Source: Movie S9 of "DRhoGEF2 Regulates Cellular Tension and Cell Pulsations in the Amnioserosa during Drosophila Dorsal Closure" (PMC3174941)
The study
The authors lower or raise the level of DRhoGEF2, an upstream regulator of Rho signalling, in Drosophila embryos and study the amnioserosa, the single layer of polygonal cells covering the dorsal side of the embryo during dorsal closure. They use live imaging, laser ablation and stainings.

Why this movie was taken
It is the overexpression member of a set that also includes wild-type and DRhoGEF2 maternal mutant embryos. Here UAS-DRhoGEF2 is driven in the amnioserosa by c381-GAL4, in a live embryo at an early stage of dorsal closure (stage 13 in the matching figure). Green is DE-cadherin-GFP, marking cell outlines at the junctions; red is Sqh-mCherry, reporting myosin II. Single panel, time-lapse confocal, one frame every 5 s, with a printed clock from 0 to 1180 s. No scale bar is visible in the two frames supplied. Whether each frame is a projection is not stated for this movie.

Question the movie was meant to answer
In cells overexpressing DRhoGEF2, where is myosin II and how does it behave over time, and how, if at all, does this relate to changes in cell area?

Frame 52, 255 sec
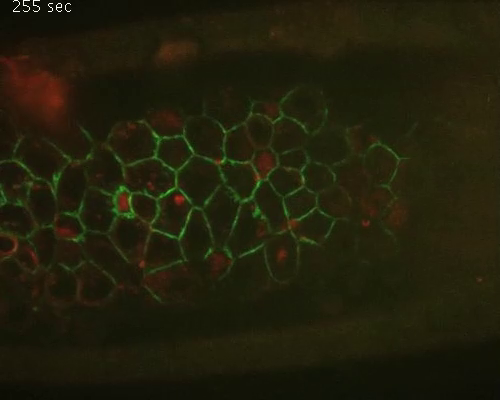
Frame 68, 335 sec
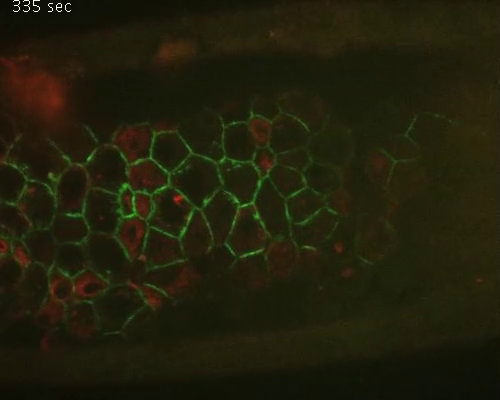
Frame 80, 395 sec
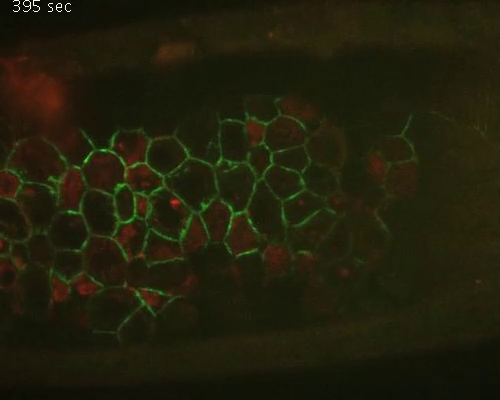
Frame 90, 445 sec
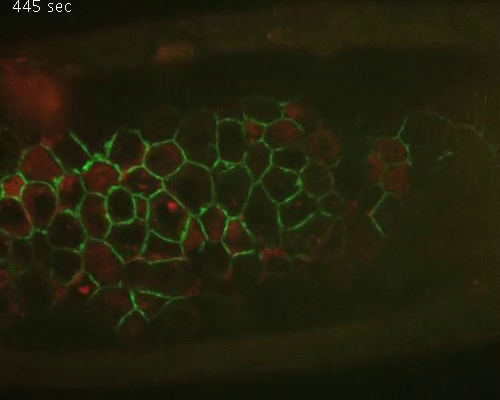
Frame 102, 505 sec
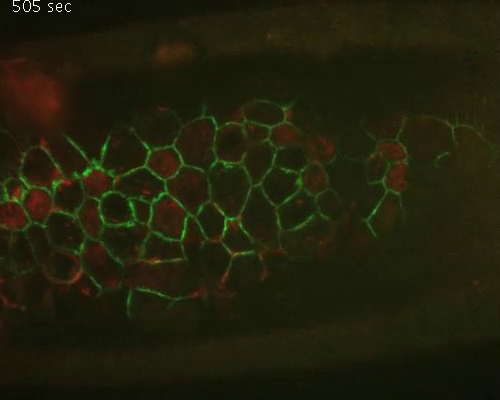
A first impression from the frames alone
Two touching cells seem to keep different periods, so their contraction order slips and finally reverses. Seen: oval cell filling starts near 130, 600 and 1100 s. The cell below starts near 260, 665 and about 1045 s, as a ring in the first two pulses and as haze in the third. The cell below therefore follows the oval by about 130 s, then by about 65 s, then leads it by about 55 s. Its interval is roughly 380-405 s, against 470-500 s for the oval. The notes describe contraction passing outward from the oval cell, and by the third cycle that order no longer holds for this neighbour. Inference: with excess DRhoGEF2, each apex may run its own Rho-myosin clock that neighbours only weakly pull on, rather than being triggered by a stretched or contracting neighbour. The oval-partner pair keeps its order in both complete cycles, so coupling may differ from junction to junction.

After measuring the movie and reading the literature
Two touching cells swap their contraction order
In one fly embryo with extra DRhoGEF2, two touching cells pulse at different intervals, so the one that contracted second at first contracts first by the third pulse; similar order swaps were also seen in the two normal embryos measured.

What decides the meaning was not tested: no ablation, no hour-long record, and no simulation of how often noise alone would reverse two cells. What is seen is one pair, over three pulses, in one embryo.

The amnioserosa is a sheet of cells that tighten and relax as myosin gathers on the apex. The oval cell fills at 175, 645 and 1150 s and the cell below it at 285, 675 and 1055 s, so the lower cell follows by 110 s, then 30 s, then leads by 95 s. Rim, core and upper edge all show the change of sign (3 of 3). It is the same cell throughout, and it closes as a ring in the third pulse too. Drift, repeated frames, saturation and background do not explain it. The oval-partner pair keeps its order in its 2 measurable cycles.

Inside this movie the case is unusual. It is the only clear reversal in 40 neighbour pairs, most of which have only two pulses, and neighbours start more in phase than shuffled cells (p = 0.012). The lower cell has the two shortest of 24 intervals (390 and 380 s; mean 508 s), and the 4 cells with two intervals repeat them within 0-65 s. These results favour individual periods and some coupling.

The other movies show that reversal does not need excess DRhoGEF2. About 41 of 77 neighbour pairs reverse in a second overexpression movie and about 34 of 42 in wild type. Slip in one direction through reversal over two cycles occurs in 16 of 60 and 16 of 42 pairs. In the wild-type myosin movie 2 of 3 clean pairs reverse. These are single embryos, tracked by area without hand correction, mostly at 30 s per frame.

Whether each cell owns a fixed period is unsettled. In the second overexpression movie cell identity explains little of the interval spread (ICC 0.09, p about 0.1), but the answer moves from p < 0.001 to p = 0.84 with the detection threshold. Wild type gives ICC 0.22, p = 0.005. Coupling is weak rather than absent: neighbours reverse less than random pairs in overexpression and drift less in wild type (both p = 0.003), yet phase locking is no higher than random.

The source paper, in the passages and Figs 3-7 that I opened, reports asynchronous pulsing and a period of 387±119 s on overexpression but no neighbour phase. The nearest paper, PMC4656187, describes transient phase coordination and area change governed mostly by a cell's own myosin in wild type. What is left as new is one tracked slip in one overexpressing pair: real, but a new case of known asynchronous pulsing.

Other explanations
1. Stable cell-specific clocks with different periods (the first reader's version), as a contributor: about 35%. For: in the main movie the 4 cells with two intervals repeat them within 0-65 s (390/380, 470/505, 475/540, 545/545), against a field SD of 70 s; S1 ICC 0.22, p = 0.005; S3 at the most lenient threshold. Against: only two intervals per cell, and in S3 over four to five cycles ICC is 0.09, p about 0.1, and absent at the strictest threshold.
2. Excess DRhoGEF2 uncouples neighbours: about 7%. Against: wild-type reversals are at least as frequent. One embryo per movie and unmatched cell sizes and periods leave a small effect open.
3. The third pulse of the cell below is triggered by its lower right neighbour: about 20%. For: that neighbour rises at 1045 against 1055 s. Against: its earlier pulses are weak and poorly matched. Untested without ablation.
4. Wrong cell or focus artefact: under 3%.
5. A fixed-order wave from the oval cell: contradicted for this neighbour (1 pair), not for its partner (2 of 2 cycles keep order).

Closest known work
Nearest: PMC4656187 (opened), wild-type amnioserosa. Phase of cell shape fluctuations is only transiently coordinated into in-phase ribbons; 117,798 neighbour pair instances are classed as myosin correlated, uncorrelated or anti-correlated; a cell's area change depends mostly on its own myosin, with a neighbour effect largely indistinguishable from randomised neighbours. Same: weak neighbour dependence and transient phase relations. Left as new: a tracked progressive slip through reversal in a single DRhoGEF2-overexpressing pair.
PMC3174941 (source, passages and Figs 3-7 opened): same genotype, asynchronous pulsing, wide period spread; no neighbour phase.
PMC3997421 (passages opened): perturbed amnioserosa mechanics, nothing on neighbour pulse phase in those passages.
PMC7710677 (abstract only): Rho pulse dynamics depend on GEF-H1 level in single cells; different cell type.
Blanchard 2010, cited there, could not be opened.

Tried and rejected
Nearest-pulse matching gave false slips of a whole cycle; replaced by ordered matching. Median slip per cycle in the main movie, neighbours 55 against non-neighbours 70 s, p = 0.11: inconclusive. Phase locking of neighbours no higher than random pairs in S3 (p = 0.29) or S1 (p = 0.44); mean neighbour cosine near zero in both (-0.018, -0.010). S1 reversal fraction of neighbours no different from random pairs (p = 0.28). Successive intervals in one cell are anticorrelated (S3 -0.5, S1 -0.35), partly expected from subtracting each cell's mean. Area of the cell below is jumpy because its lower border fades, so myosin was used. In S7 three tracks were unreliable or incomplete and left out. First tracking run failed and was redone on a crop. Searches for coupled-oscillator models gave nothing closer. S2 and S10 not opened.

